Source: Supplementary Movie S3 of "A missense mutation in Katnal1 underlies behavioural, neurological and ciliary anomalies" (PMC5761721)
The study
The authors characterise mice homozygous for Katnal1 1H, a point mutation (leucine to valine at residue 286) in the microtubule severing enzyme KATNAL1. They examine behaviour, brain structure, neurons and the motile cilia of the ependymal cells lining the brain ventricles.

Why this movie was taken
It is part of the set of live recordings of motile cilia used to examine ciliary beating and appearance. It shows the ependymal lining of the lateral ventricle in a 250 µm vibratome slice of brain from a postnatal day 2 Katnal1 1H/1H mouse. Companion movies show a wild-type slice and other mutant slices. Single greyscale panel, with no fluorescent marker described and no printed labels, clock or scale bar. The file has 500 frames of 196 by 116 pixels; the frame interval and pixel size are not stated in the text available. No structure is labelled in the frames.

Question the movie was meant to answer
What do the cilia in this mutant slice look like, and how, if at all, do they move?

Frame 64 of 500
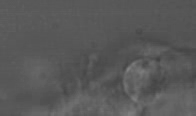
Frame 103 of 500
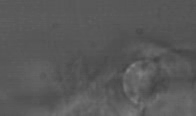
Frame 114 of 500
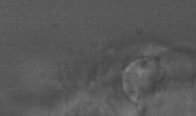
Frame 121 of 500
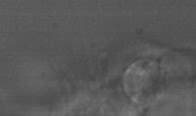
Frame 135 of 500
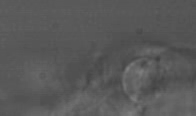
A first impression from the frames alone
A neighbouring process seems to recur every 28-29 frames, in a non-integer ratio to the swollen-ended cilium's cycle. On the contact sheets, sampled about every 14 frames, a dark process near one patch of wall is visible in roughly every second sample (29, 86, 115, 143, 172, 200, 257, 286, 314, 343, 371, 400, 428, 457) and weak or absent in most samples between. That suggests a recurrence near 28-29 frames held over many cycles. The swollen-ended cilium averages about 67 frames per cycle, a ratio near 2.3 rather than the simple twofold difference in my summary. If real, adjacent motile cilia in one mutant field beat steadily at different rates. A loaded or structurally altered cilium could be slow, or cells at P2 may differ in maturity. Sparse sampling could hide a faster true rate, frames 58 and 229 are doubtful, and the process also shows at 121, 135, 375 and 442, so it may be more than one cilium.

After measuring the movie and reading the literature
Swollen-tipped cilium beats slower than nearby cilia
In one mutant brain-slice movie, a single cilium with a swollen tip swings about once every 66 frames while a spot on the wall beside it repeats, less regularly, about every 29 frames, which fits the paper's own statement that abnormal cilia beat more slowly.

What could not be tested comes first. No cilium at the wall could be traced from base to tip, there is one swollen cilium and no matched wild-type recording, so neither the identity of the wall process nor the cause of slow beating is settled.

The first reader saw a dark process at the ventricular wall in about every second contact-sheet sample and proposed a 28-29-frame recurrence, faster than the swollen-tipped cilium. Samples 14 frames apart make aliasing a real danger, so all 500 frames were used. The recurrence survives: the largest spectral peak is 29.4 frames with autocorrelation peaks at 30 and 60, and 4 of 4 patch placements give 29.25-29.75 frames. Of the reader's 14 named frames, 11 are darker than the median.

It is not a steady clock. Only 13 of 18 intervals between dark events lie at 24-34 frames, and the period moves from about 31 to 28 between halves. When motion locked to the swollen tip is subtracted, the peak keeps its period but is significant only in a tight patch on the process (0 of 200 surrogates), not in wider or shifted ones (p=0.07-0.25).

The swollen end is much clearer: 6 of 6 intervals between leftmost positions are 60-71 frames, mean 65.5. The wall peak sits at 2.25 cycles per tip cycle with a weaker part at 2.0, and dark events are not significantly tip-locked, though six cycles give little power. The wall signal is therefore probably a neighbouring cilium or tuft with some of the swollen cilium's own shaft mixed in. The surface above the rounded body has a third rhythm of 23 frames, close to three per tip cycle.

At the stated 500 frames per second, if every frame was kept, these are about 7.6, 17 and 22 Hz, beside the paper's means of 14.25 Hz (mutant) and 22.39 Hz (wild type).

The biology is largely already stated. The source paper says abnormal cilia, this example included, always beat abnormally and more slowly; Figure 5 plots genotype averages, and Supplementary Figures S1-S3 do not concern cilia. Uneven beat rates within ciliated tissue are known in zebrafish and mouse ventricle, and selected tiles of mutant movie S4 also differ. What is added is a number for one cilium in one field.

Verdict: slower swollen cilium confirmed; a separate, steady neighbouring rate only partly supported; low interest. Tracking many swollen and plain cilia in the same tufts would decide it.

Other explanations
1. The dark process is wholly or largely the swollen cilium's own shaft, seen twice per stroke (about 33 frames expected). For: a 34.5-frame side peak and a 2.0-per-cycle peak; 3 of 6 tip cycles contain exactly two dark events; the stalk appears to run toward the patch in frames 134-138; wider patches weaken when tip-locked motion is removed. Against: main peak at 29-30 frames, 2.25 per cycle; the process is dark with the tip at either extreme; the tight patch survives removal. About 22%, and partial contamination is likely.

2. Coloured noise from overlapping cilia without a stable rate. For: intervals 13-36 frames, p=0.08 for the patch mean. Against: tight patch 0 of 200. About 9%.

3. Aliasing by the contact sheets (every second sample at 14.3 frames is the Nyquist pattern, so true periods of about 9.5, 5.7 or 4.1 frames would look the same). Against: largest full-movie peak is 29.4 frames. About 3%.

4. Drift or movement of the rounded body. Against: its edge varies mainly at 83 frames and the 29-frame map is localised at the wall. About 1%.

Load from the swelling, a defective axoneme and immaturity at P2 cannot be separated here.

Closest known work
Nearest: PMC5761721 (source; passages opened). Same movie and same direction (abnormal cilia slower). Left as new: only per-structure numbers for one field.
PMC9940908 (passages opened): zebrafish nose and adult brain show heterogeneous ciliary beat frequency in patches; same phenomenon, different animal, no swollen cilia.
PMC5651853 (passages opened): mouse lateral ventricle cilia classed at >60, 30-60 and <30 Hz; same tissue; all rates in this movie would fall in the slowest class.
PMC3527152 (passages opened): notes earlier TEM of swollen-tip ependymal cilia in Bbs1 mice and says defects may influence beat frequency; no live measurement in the passages read.
PMC3555703 and PMC3607980, passages opened: high-speed CBF in rat ependyma; methods precedent.
PMC4204823 (abstract only): Spag6-deficient tracheal cilia beat slower and unsynchronised.

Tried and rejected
Aliasing from 14-frame sampling (rejected). An exact 2:1 relation to the tip (main peak is 2.25, but a 2.0 component remains). A steady single clock (rejected: only 13 of 18 intervals at 24-34 frames). Harmonic-sum estimates on thirds of the movie were unstable (63.75, 29, 59.75 frames). PC1 surrogate p=0 came from a 10-frame whitened peak, not the 29-frame one; 10 frames may be a 3rd harmonic or 50 Hz, so it is not counted. Many tiles of the main movie pick lags of 60-68 frames, including some on the rounded body; this can be twice 31 near the wall, so those tiles do not identify the swollen cilium. S1/S2 comparison dropped because frame intervals seem to differ.

